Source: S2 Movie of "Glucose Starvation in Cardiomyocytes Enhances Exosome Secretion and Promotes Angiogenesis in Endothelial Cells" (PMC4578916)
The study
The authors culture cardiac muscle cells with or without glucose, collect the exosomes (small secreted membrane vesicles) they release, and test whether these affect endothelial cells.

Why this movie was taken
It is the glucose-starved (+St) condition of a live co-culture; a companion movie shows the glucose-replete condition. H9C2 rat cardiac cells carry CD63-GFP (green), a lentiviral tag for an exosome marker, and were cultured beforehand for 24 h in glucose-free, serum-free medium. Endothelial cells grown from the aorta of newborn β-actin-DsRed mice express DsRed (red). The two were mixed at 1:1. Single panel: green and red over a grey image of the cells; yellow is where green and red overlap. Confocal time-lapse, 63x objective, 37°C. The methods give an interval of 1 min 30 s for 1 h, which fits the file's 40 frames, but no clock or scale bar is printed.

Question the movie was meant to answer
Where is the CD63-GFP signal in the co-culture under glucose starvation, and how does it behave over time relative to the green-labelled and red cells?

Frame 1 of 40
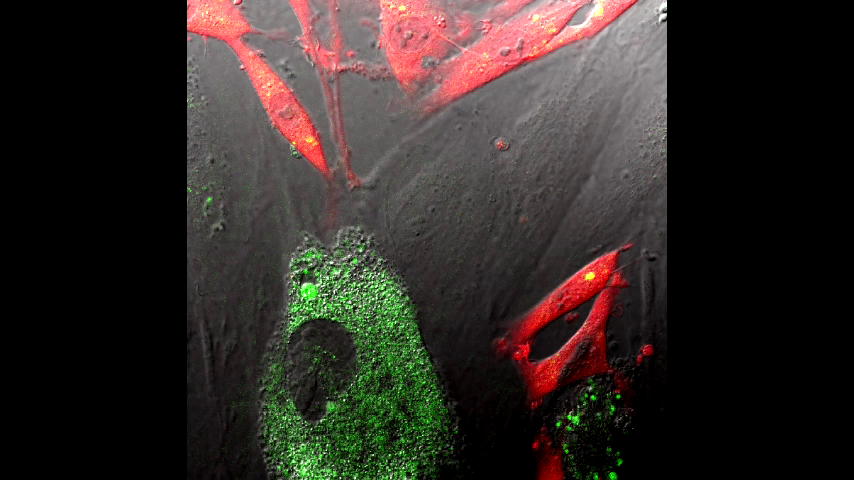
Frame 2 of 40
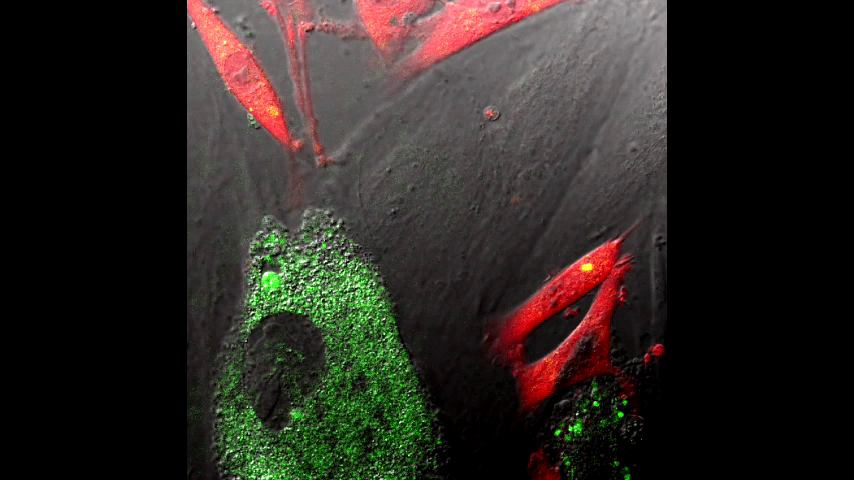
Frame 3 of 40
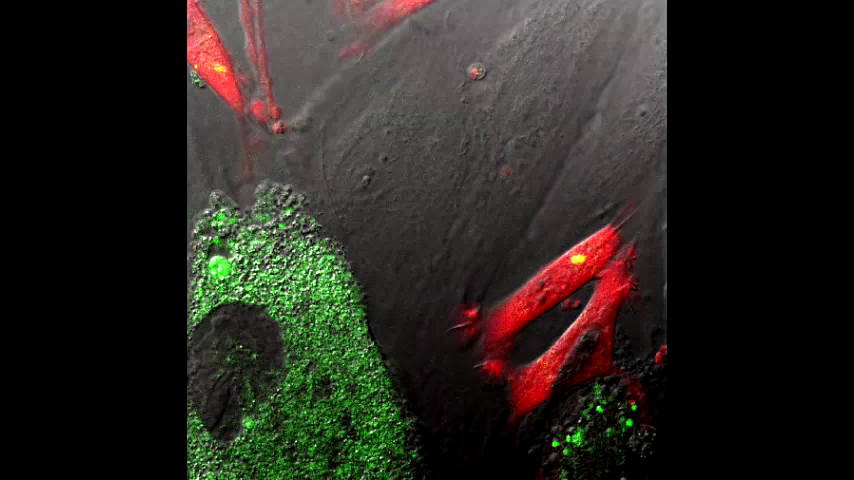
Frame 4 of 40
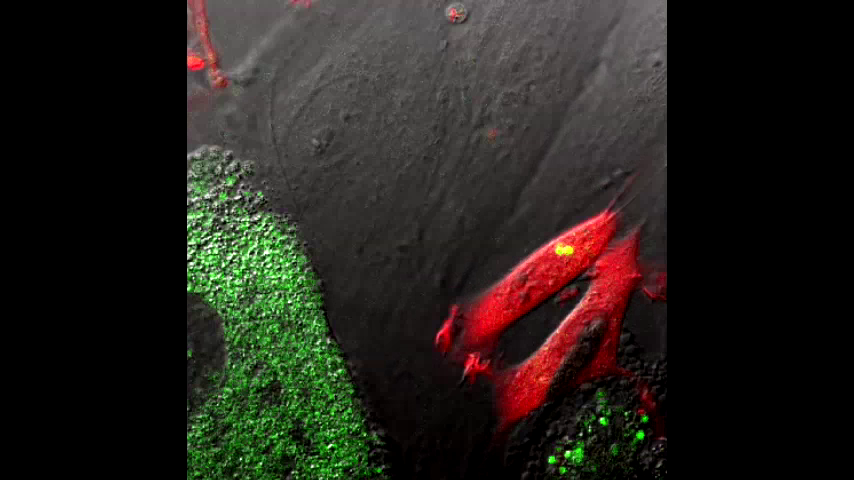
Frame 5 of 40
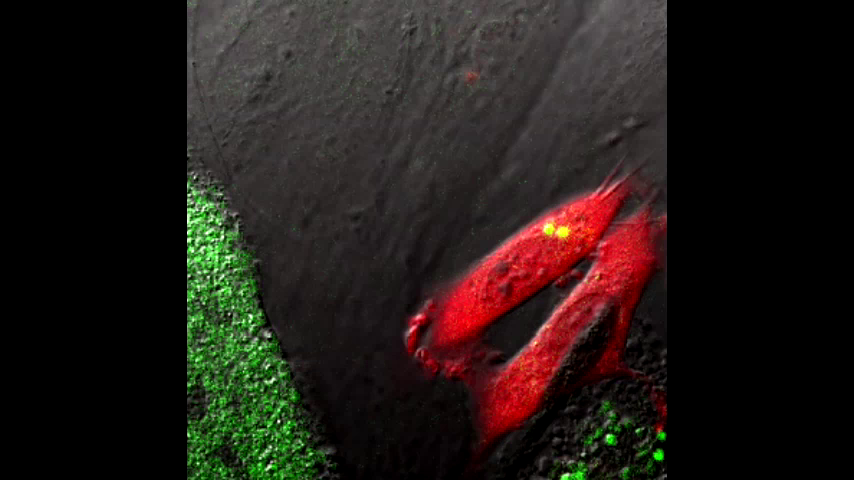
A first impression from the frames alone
Overlap spots are already present in several endothelial cells, including cells with no visible donor body beside them. At frame 1 compact overlap spots lie in the spindle cell, the broad cells and the upper cell of the pair, and smaller ones become visible in the lower cell. They range from one bright cluster to many small points, and none is seen to arrive. Either uptake before filming was common, or the spots are an endothelial feature such as lysosomal autofluorescence or concentrated DsRed with a green-emitting form. The notes record that the inner upper body is also brighter in the DsRed channel than nearby cytoplasm, which keeps the second reading open. This decides whether the movie concerns transfer at all.

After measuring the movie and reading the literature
Green spots predate filming; none seen entering
Green spots said to be vesicles passing from heart cells to blood-vessel cells are already inside 9 of 10 vessel-cell bodies when the two movies begin, none is seen crossing into a cell, and many hold slightly extra red, so the movies cannot tell donated vesicles from the cells' own digestive compartments.

What the movies cannot settle comes first: neither contains DsRed endothelium alone or with untagged donors, so the source of the green is untested.

The spots themselves are real and early. In the first frames they occupy 9 of 10 endothelial bodies: 6 of 6 in the main movie, splitting three segmented objects by eye, and 3 of 4 in S1, where a dim, edge-cut red cell has none. Inverted peaks give zero in the segmented cells. 'No visible donor beside them' is weak, because those cells are cut by the frame edge, while the spindle points at a donor and the pair touches one. Early presence is ordinary: H9C2 were added a day before imaging.

Entry is not seen. Most apparent arrivals are flicker or relinking. I inspected four that began near a cell edge; none had a spot outside beforehand, two were the same inside spot, one brightened from a faint inside spot and one stayed undecided. Quick or out-of-plane entry remains possible, but the statement that transfer 'can be observed' goes beyond these images.

The endothelial-feature reading gets partial support. Using red minus blue, which added green does not change, spots show median excesses of 13.5 and 17.1 grey levels, against 1.5 and 2.4 at random points and 1.7 and 1.2 for injected green spots. By track, 17 of 27 exceed 10, against 2 of 27 nulls; ten do not, and three of the main movie's four positives are fragments of one pair. So red enrichment is common, not universal. Concentrated DsRed alone is not the cause, since bright red debris has almost no green.

My reading, at about 50%, is endothelial late endosomes or lysosomes loaded before filming, many with retained DsRed. Lysosomal accumulation of RFP is known, CD63 uptake and acidification have been filmed elsewhere, and anti-GFP dots in HUVEC support uptake, although that figure lacks an untagged-donor panel. Autofluorescent lysosomes remain the main rival at about 25%; such granules mislead imaging in microglia. The main pair lost about half its green while the left donor held steady, but the right donor region brightened, so focus change cannot be dismissed.

The functional figures (Fig 6, S2 Fig) contain medium and GW4869 controls but no spot imaging. Finally, S2's field, captioned +St, is printed as -St in Fig 4B, and S1's is reversed, so no starvation effect should be read from these movies. Imaging DsRed endothelium alone and with untagged H9C2 would decide the matter.

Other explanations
1) Endothelial lysosomal autofluorescence, no transfer (about 0.25). FOR: 9 of 10 bodies; joint red and green in many spots; main pair fades while left-donor green is steady; granules in young mouse microglia confound live imaging. AGAINST: one S1 red cell has no spot, though dim and cut; several spots have no red excess; brightest spots match donor structures; free green particles exist. Fading also fits refocus, quenching or bleaching.
2) Green-emitting form of DsRed in puncta (about 0.1). FOR: N42H DsRed variants emit green under blue light; DsRed.T3 puncta in ES cells, an unpublished remark. AGAINST: bright debris and cytosol show no green. The variant in this mouse was not verified.
3) Projection overlap with donor material above or below (about 0.1). FOR: single 2D plane; some spots lack red excess. AGAINST: spots ride with the cell.
4) Display or compression artefact (about 0.05). AGAINST: injection and inverted-peak controls. Nonlinear display not excluded.

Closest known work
Nearest: PMC4578916 (opened; source), same spots, read as transfer. Left as new: the count at frame 1, failure to find a crossing, partial red excess, label conflict.
PMC7190671 (opened): CD63 reporter filmed during uptake (median 6 min from contact) and acidification (median 7 min); there entry is seen and the red tag is on CD63.
PMC9385206 (opened): RFP persists in lysosomes, GFP is degraded; same principle, no transfer assay.
PMC8973892 (opened): lysosomal autofluorescence confounds live imaging of young mouse microglia; other cell type.
PMC2678115 (opened): green chromophores in N42H DsRed variants; not tested in endothelium.
PMC1192791 (opened): DsRed.T3 puncta in ES cells; not examined as false green.
PMC5342341 (opened): tetrameric DsRed aggregates in a different mouse.

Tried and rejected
Raw red brightness: saturated in frame 1 (38%), so later frames and R-B used. DsRed bleed-through: no green in bright debris or cytosol. Compression as source of red excess: rejected by injected spots. 'Red excess in all spots': rejected, 17 of 27 tracks. 'Every endothelial cell': narrowed to 9 of 10. Edge entries: 0 of 4 with an outside precursor, 1 undecided. Fading as proof of autofluorescence: non-specific. Starvation comparison: labels conflict.

